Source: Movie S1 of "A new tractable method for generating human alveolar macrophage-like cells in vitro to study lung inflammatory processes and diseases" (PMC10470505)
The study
The authors culture human blood monocytes with lung surfactant and cytokines to make alveolar macrophage-like (AML) cells, and compare them with fresh human alveolar macrophages and untreated monocyte-derived macrophages (MDM), including after infection.

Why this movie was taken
It is the MDM film in a set of four (MDM, AML, alveolar macrophages, Vero E6). MDM came from healthy donors' blood mononuclear cells cultured 6 days without the lung components, then adhered; lymphocytes were washed away. They were infected with replication-competent recombinant SARS-CoV-2 carrying mCherry and nanoluciferase reporters (MOI 1 or 10; which is not stated here). Red is the virus-encoded mCherry; grey appears to be transmitted light. Single panel, Cytation 5 live imaging. The clock runs from 0:00:00 to 84:00:02 (h:min:s); the caption says "0/4-84h post-infection", so the first frame's exact time after infection is unsure. About 15 distinct frames. Scale bar appears to read 200 µm.

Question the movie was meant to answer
Where is the red viral reporter signal in these cells, and does it change over time?

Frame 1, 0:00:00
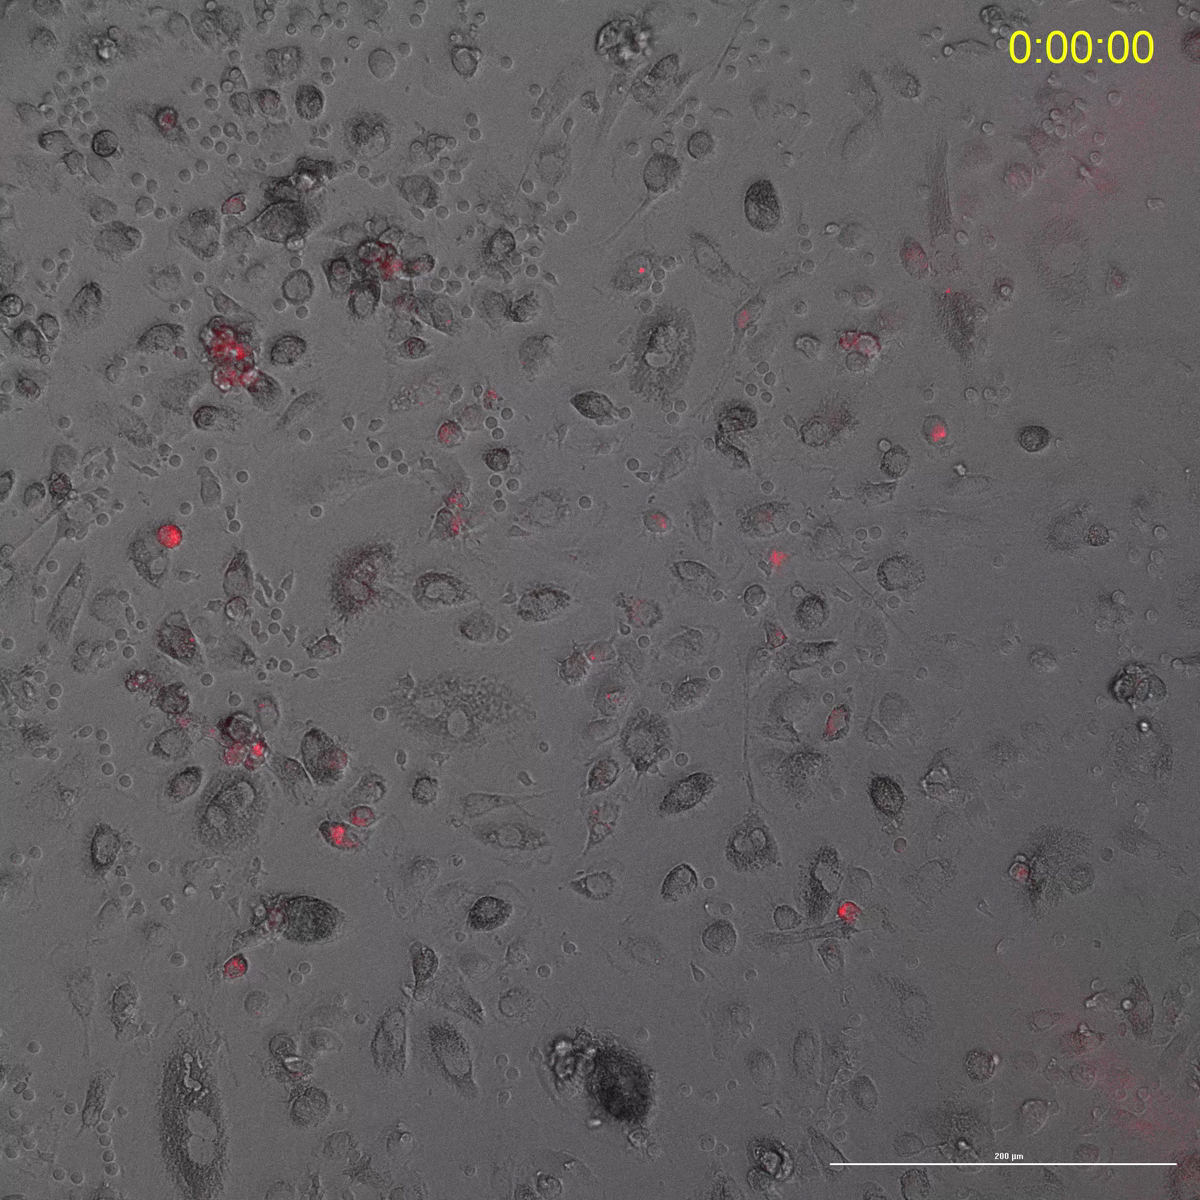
These are human macrophages grown from blood monocytes. They are adherent phagocytes that engulf particles and dead cells, and they sense viral RNA and answer with interferon and cytokines. The population is mixed: many cells are spread, granular and ruffled, some are spindle-shaped with long processes, and a few are very large, perhaps fused. The many smooth bodies about 7-8 µm across are probably lymphocytes or red cells left after washing.

The experiment asks whether SARS-CoV-2 can express its genes here. An incoming genome must reach the cytosol, be translated and be copied into subgenomic RNAs before new mCherry is made. In other studies, blood-derived macrophages undergo only abortive infection (PMC9582145) or are not detectably infected (PMC8072125).

At clock zero most spread macrophages are dark or only faintly labelled. The strongest signal lies in clumps of rounded, refractile cells, in an isolated sphere about 14 µm across against a spread macrophage, and in small spots within scattered cells. In the companion film of permissive Vero E6 cells, three cells are already filled with mCherry at the same clock reading, so some viral expression is possible by now. The patchy, spotted label here does not look like that; autofluorescent dying cells, or mCherry carried in with the inoculum and engulfed, could contribute. The hazy patches at the far edge look out of focus and cannot be assigned to cells. A spreading, brightening signal would favour replication; a static one would not.

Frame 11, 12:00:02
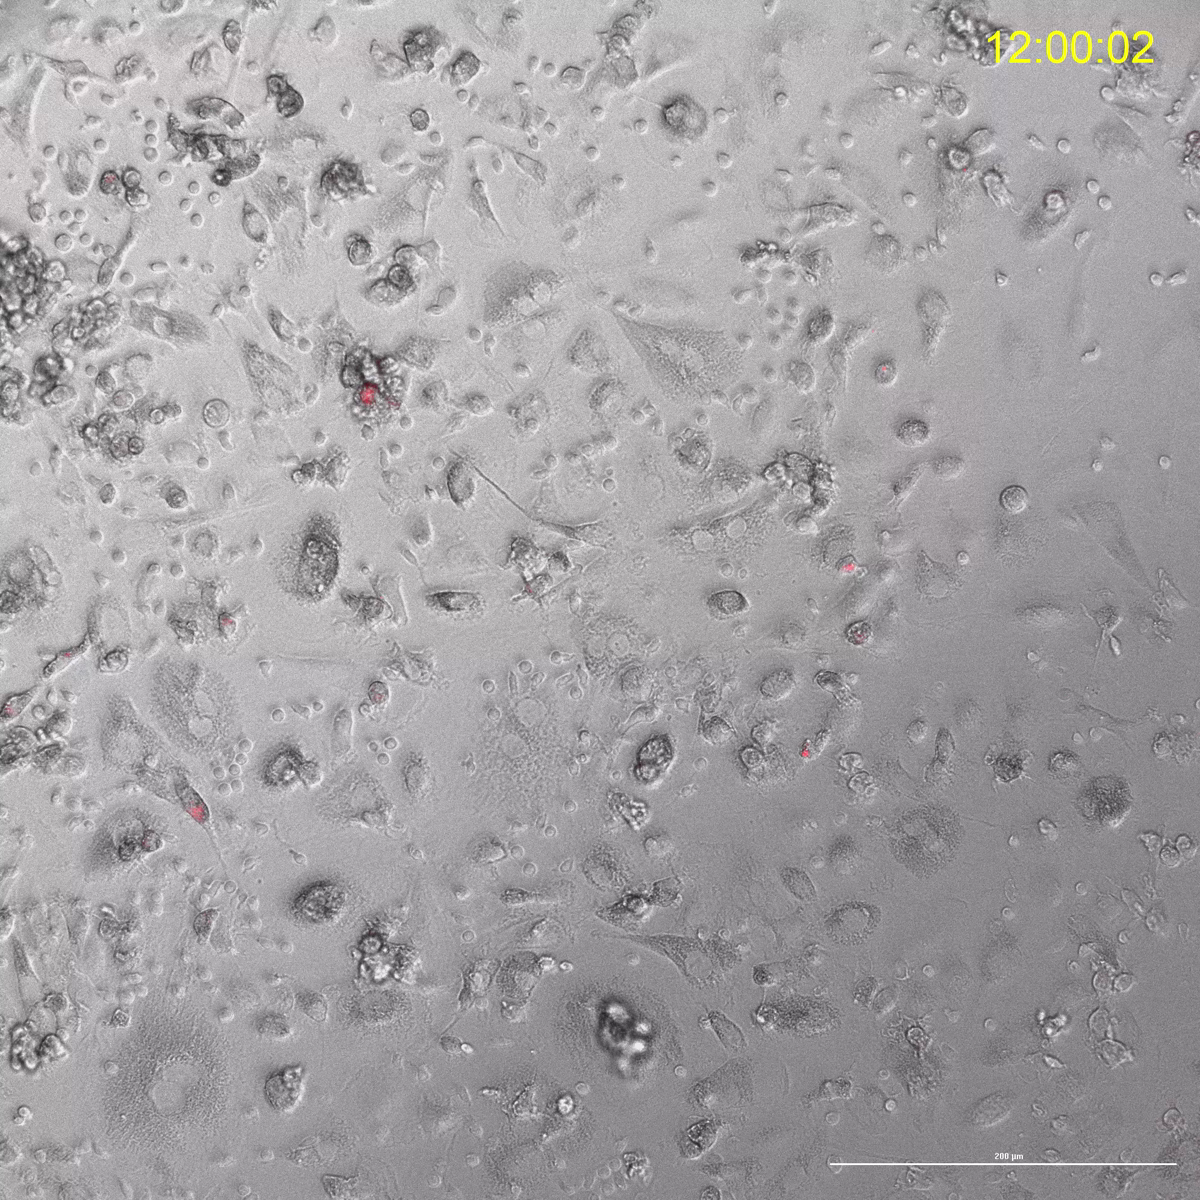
The macrophages show no spreading wave of viral gene expression over these 12 hours. mCherry is now confined to fewer, smaller spots: one bright patch inside a clump of rounded cells, one in a spindle-shaped cell, and scattered specks in or against other cells, while most spread macrophages look dark. That argues against vigorous, spreading replication so far. Part of the fall is display: the transmitted-light image brightens, and in the companion film of alveolar macrophages, whose labelled cells stay put, spots fade to about 0.6 of their brightness across the same step. A matching fade here would still leave about 30 labelled sites, and only about 14 remain, so some label has probably gone. Detachment of labelled cells or breakdown of autofluorescent debris could explain that. Digestion of engulfed mCherry is less easy to invoke, because this protein tends to stay fluorescent in lysosomes (PMC3931630).

The population has rearranged. Refractile, lumpy clusters are more numerous, including a large one at the field's edge, and several macrophages lie broad and flat. Migration, aggregation and the gathering of dying cells by phagocytes probably all contribute. Too few cells can be matched across this gap, or a shift of the field excluded, to say which signals faded and which moved; the isolated labelled sphere, for example, can no longer be identified.

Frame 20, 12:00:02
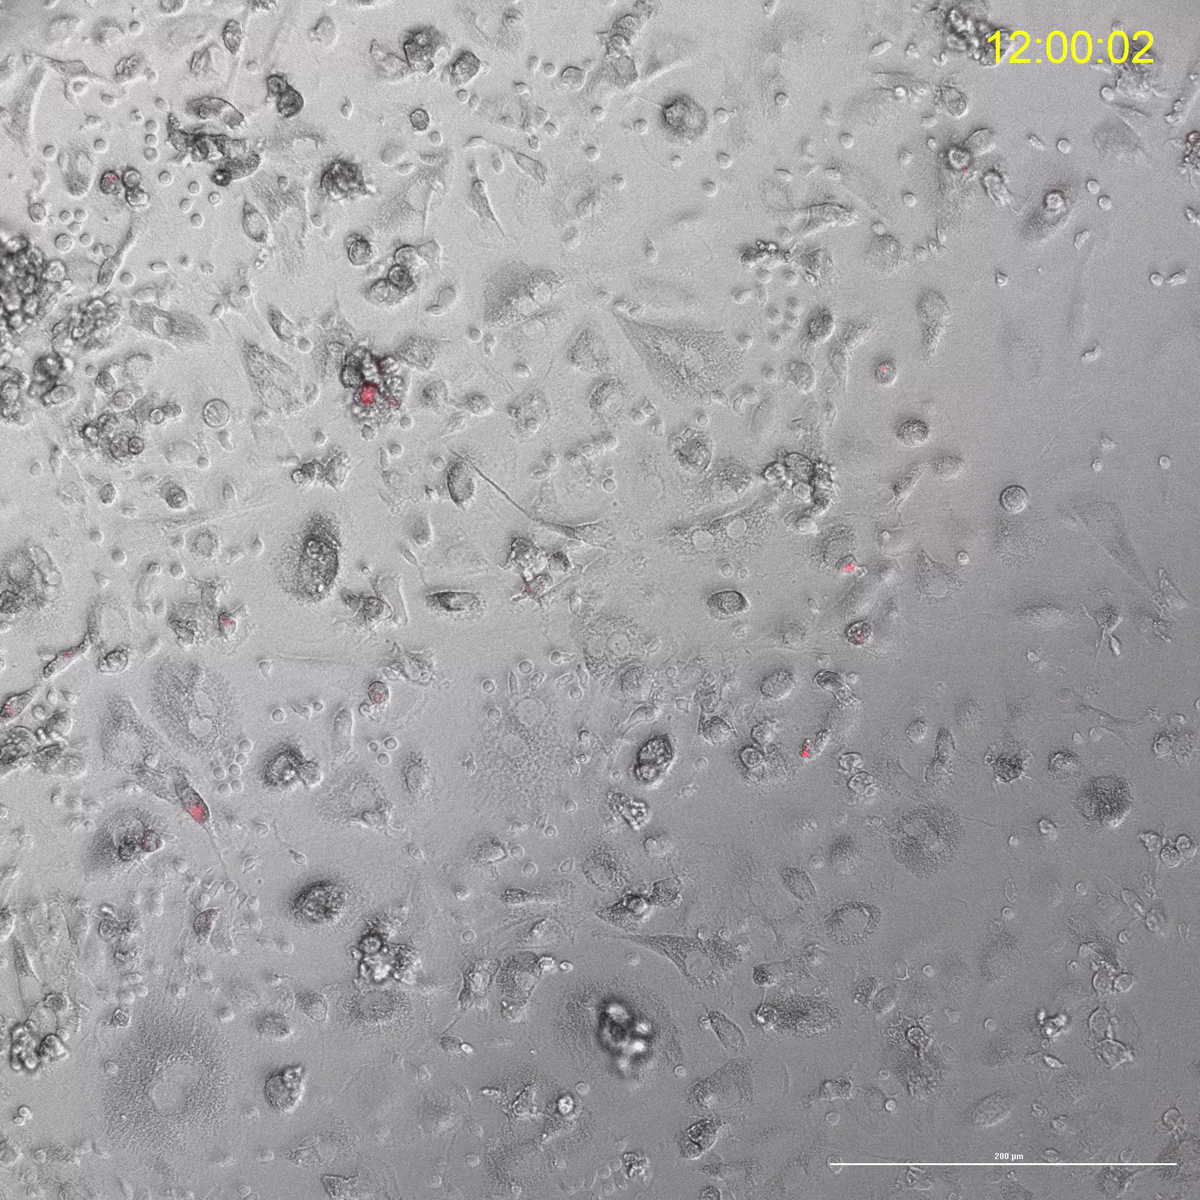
The macrophages have had no time to change: the clock still reads 12:00:02 and every cell and mCherry spot is where it was, so this is the same moment shown again. It says nothing about whether the signal is stable.

The still does show where the signal sits. In the spindle-shaped cell, mCherry forms one compact patch in part of the cell body, and elsewhere it appears as small spots in or against rounded cells. Soluble mCherry made in the cytosol usually spreads through a cell, so these patches fit engulfed material or lysosomal autofluorescence somewhat better than strong viral expression. Weak expression in a thick part of the cell remains possible. Some broad, flat macrophages nearby contain two clear round areas, probably nuclei, which would support fusion, though large vacuoles could look similar. These cells show no clear mCherry.

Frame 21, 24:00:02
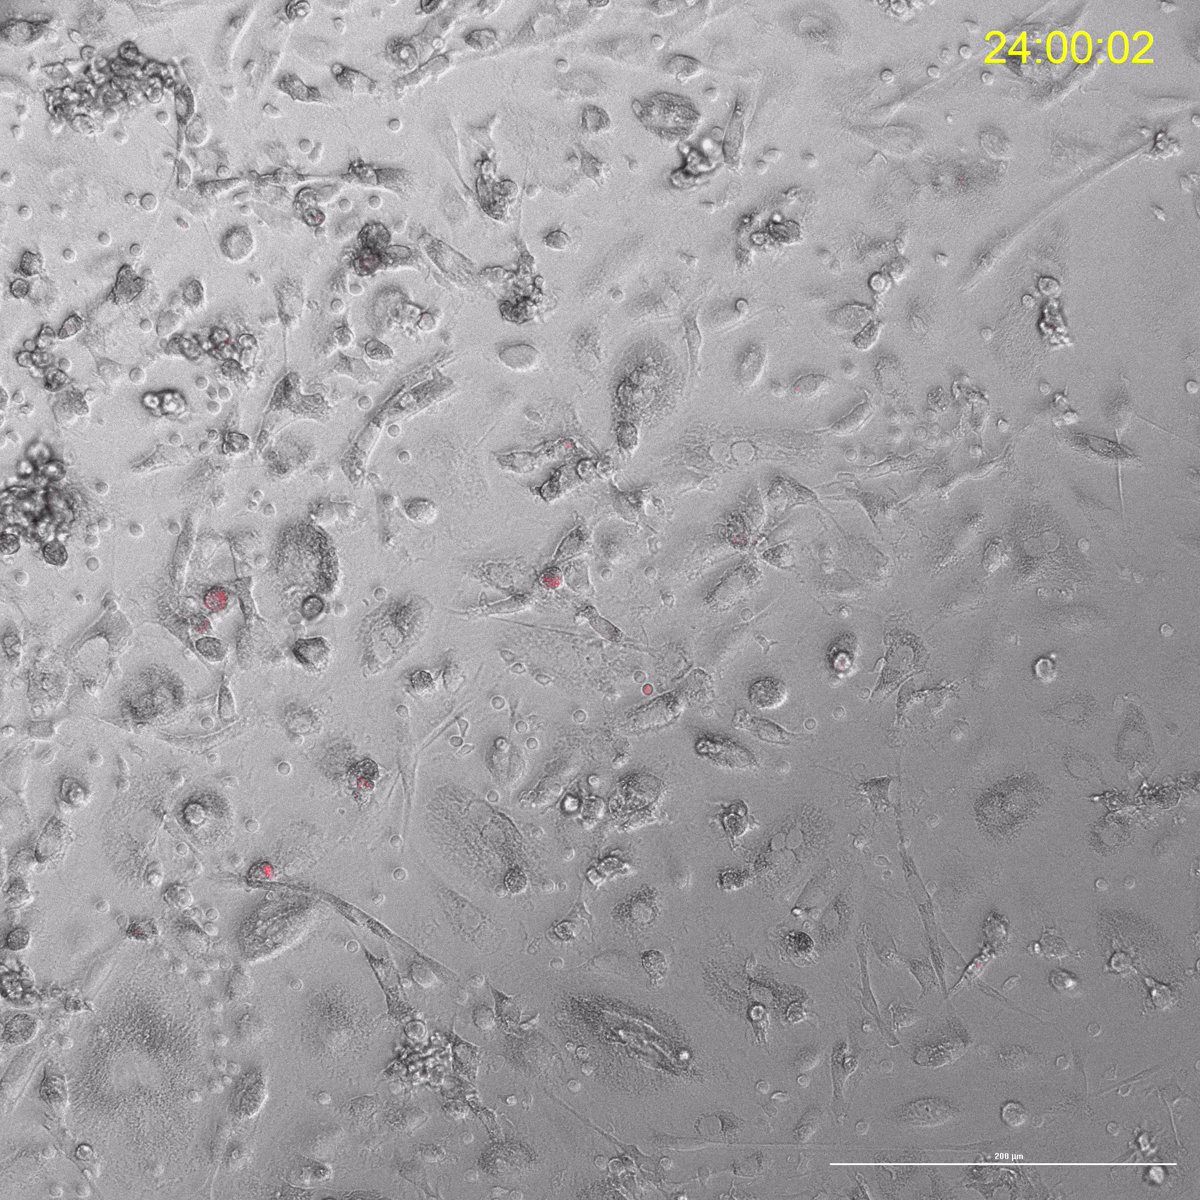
By 24 h the macrophages still show no spreading viral gene expression. mCherry remains in a handful of cells, mostly small and rounded, while nearly all the spread macrophages stay dark. In the companion film of permissive Vero E6 cells, mCherry already covers about a quarter of the field at this clock time, filling whole cells, so infection here is probably abortive or restricted.

One rounded cell about 14 µm across, lying against spread macrophages, now carries mottled signal over most of its body, and a smaller sphere is labelled throughout. The brightest spot is a compact patch in one part of a small rounded cell at the tip of an elongated one. The mottled cell is a better candidate for expression in a rounding cell than the compact patches are, but it lacks the even fill seen in Vero E6, and a dying autofluorescent cell or one loaded with engulfed material would look similar.

The macrophages are clearly motile: a giant flat cell and a granular oval cell appear to stay nearly in place, so a large field shift is unlikely, yet the clump holding the brightest 12 h patch has left its site or broken up. More cells are now elongated, some joined end to end.

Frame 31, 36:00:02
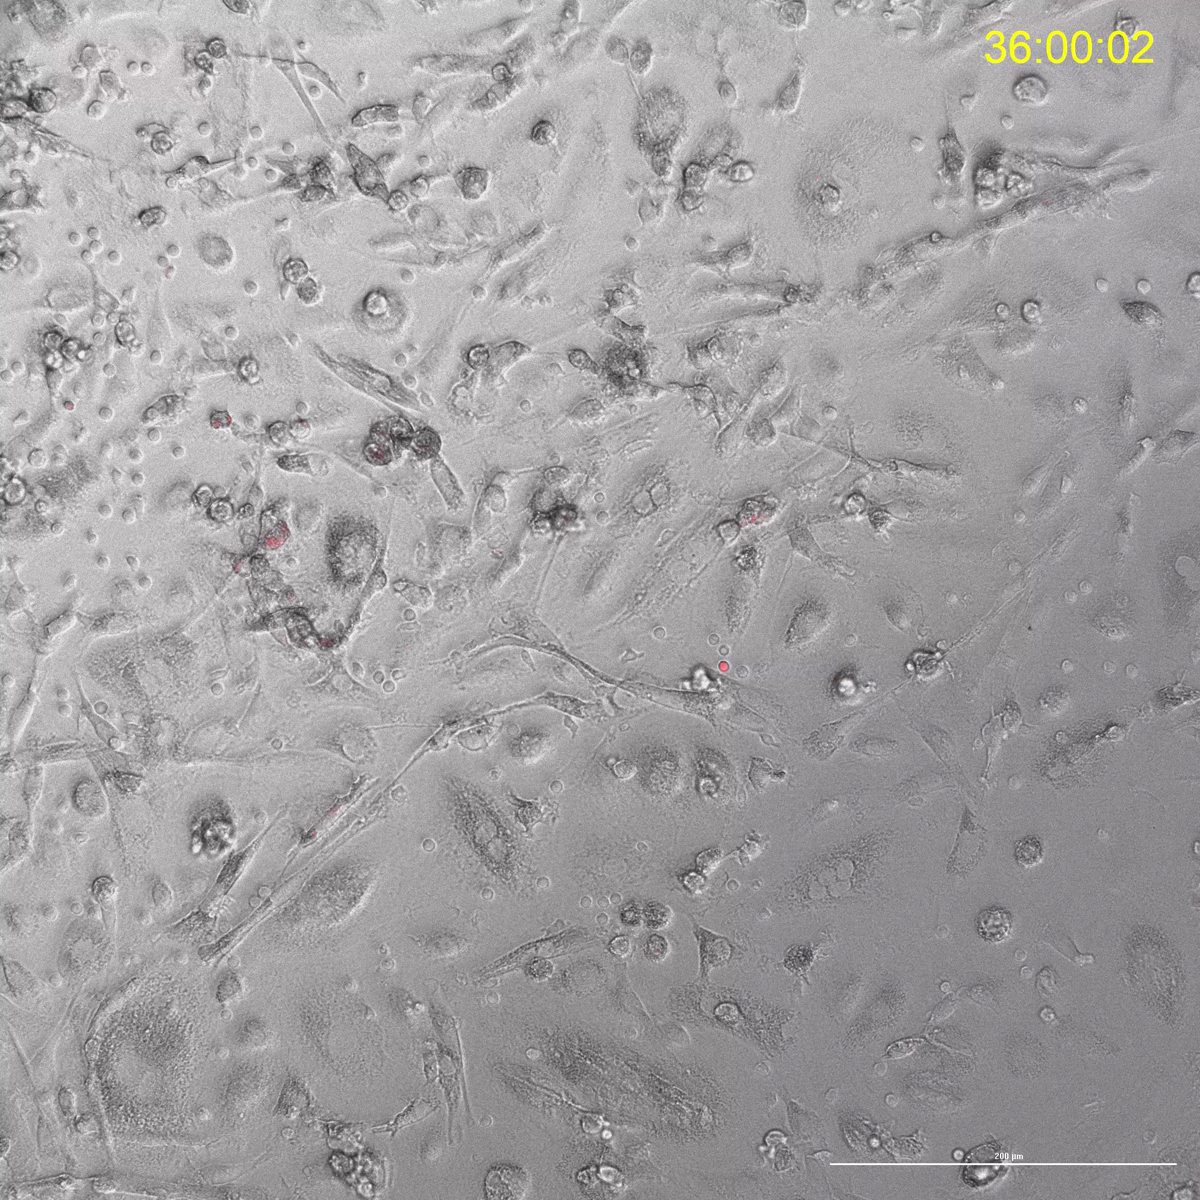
The macrophages still contain the viral signal rather than spreading it. At 36 h mCherry marks only a scattering of cells, and nearly all the spread and giant macrophages remain dark. A labelled cell beside the granular oval macrophage is probably the one that was rounded and mottled at 24 h. It is now less round, with its signal concentrated toward one side and no brighter. That weakens the case for rising expression in a rounding cell and fits engulfed or lysosomal material at least as well. A labelled sphere about 7 µm across, perhaps the earlier one, now lies beside a refractile clump. Faint specks also appear along elongated cells.

The large refractile clusters have dispersed or gone, so their cells may have migrated, detached or been engulfed. Meanwhile elongated macrophages have joined into chains more than 200 µm long, which shows that they remain adherent and motile, without obvious widespread virus-induced killing.

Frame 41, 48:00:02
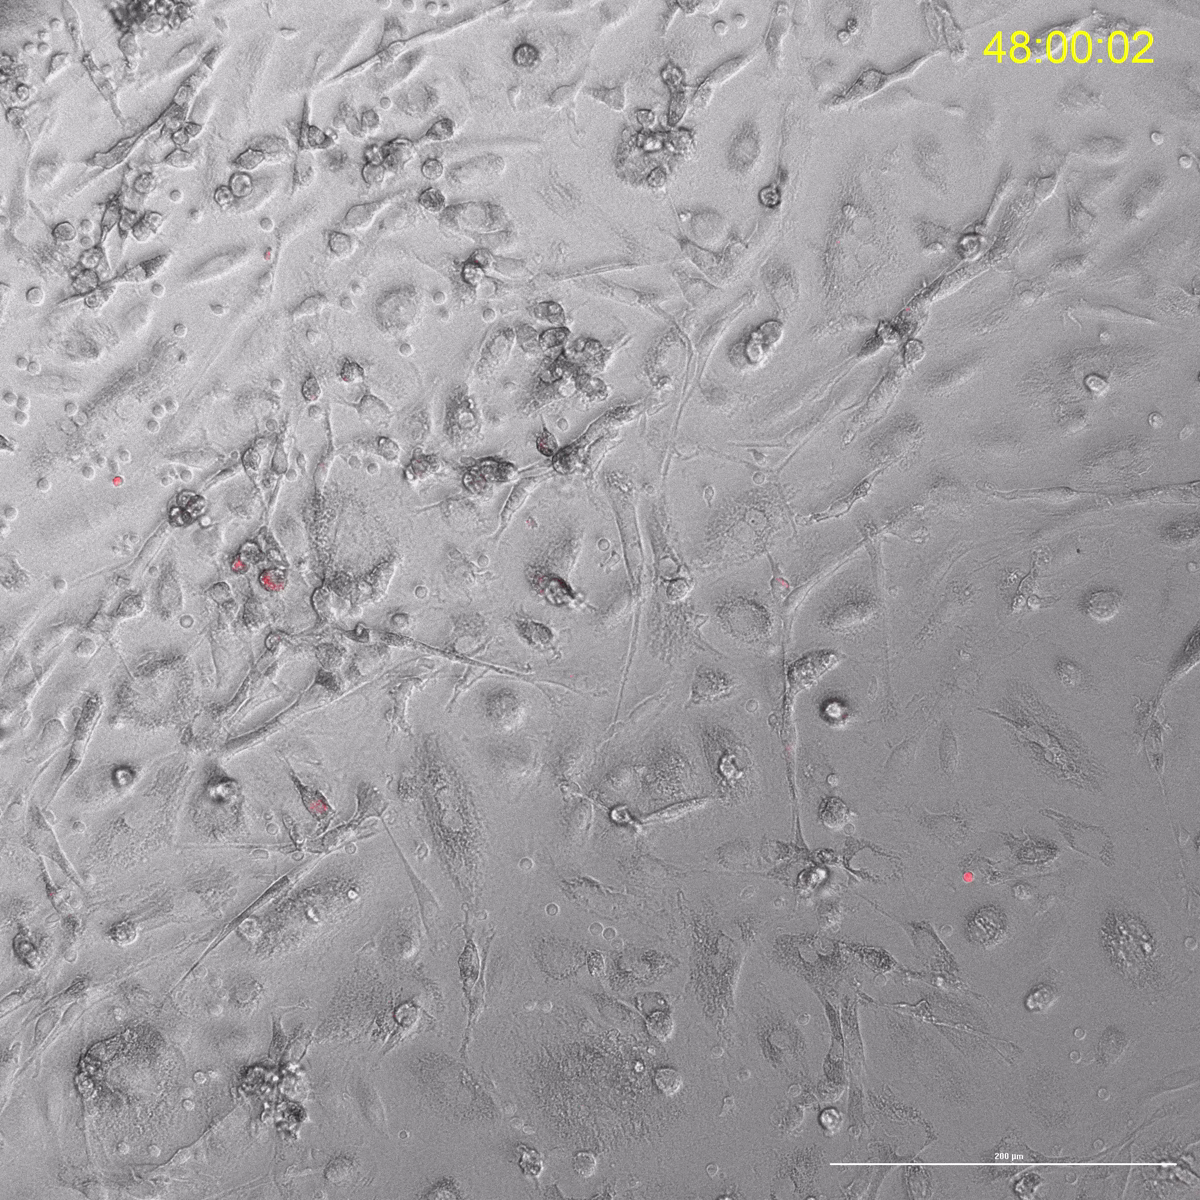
The macrophages still hold the viral signal in a few cells after another 12 h, with no spread across the layer, though two small sites read brighter. The rounded mCherry-positive cell beside the former granular oval macrophage, and the smaller labelled body next to it, have probably persisted close to where they were. The rounded cell's signal is still patchy and not clearly brighter, as expected for long-lived vesicular or lysosomal material. The smaller body reads four to five times stronger. A short spindle-shaped cell now carries mottled signal in its body, near where faint specks lay along a chain at 36 h; if it is one of those cells, contracted, its signal has risen about fourfold. Weak new expression could do this, but so could label gathering into a thicker cell body, a change of focus, or the arrival of a different cell. The brightest small sphere lies alone, about 190 µm from the earlier one; if it is the same body, it has drifted or been carried.

The adherent macrophages keep remodelling. The oval cell appears to have spread into a broad, flat one, the long chain has been rearranged, and new strands link cells elsewhere. Refractile clusters have re-formed, so their loss at 36 h was not lasting clearance. Most macrophages remain spread, arguing against widespread virus-induced killing.

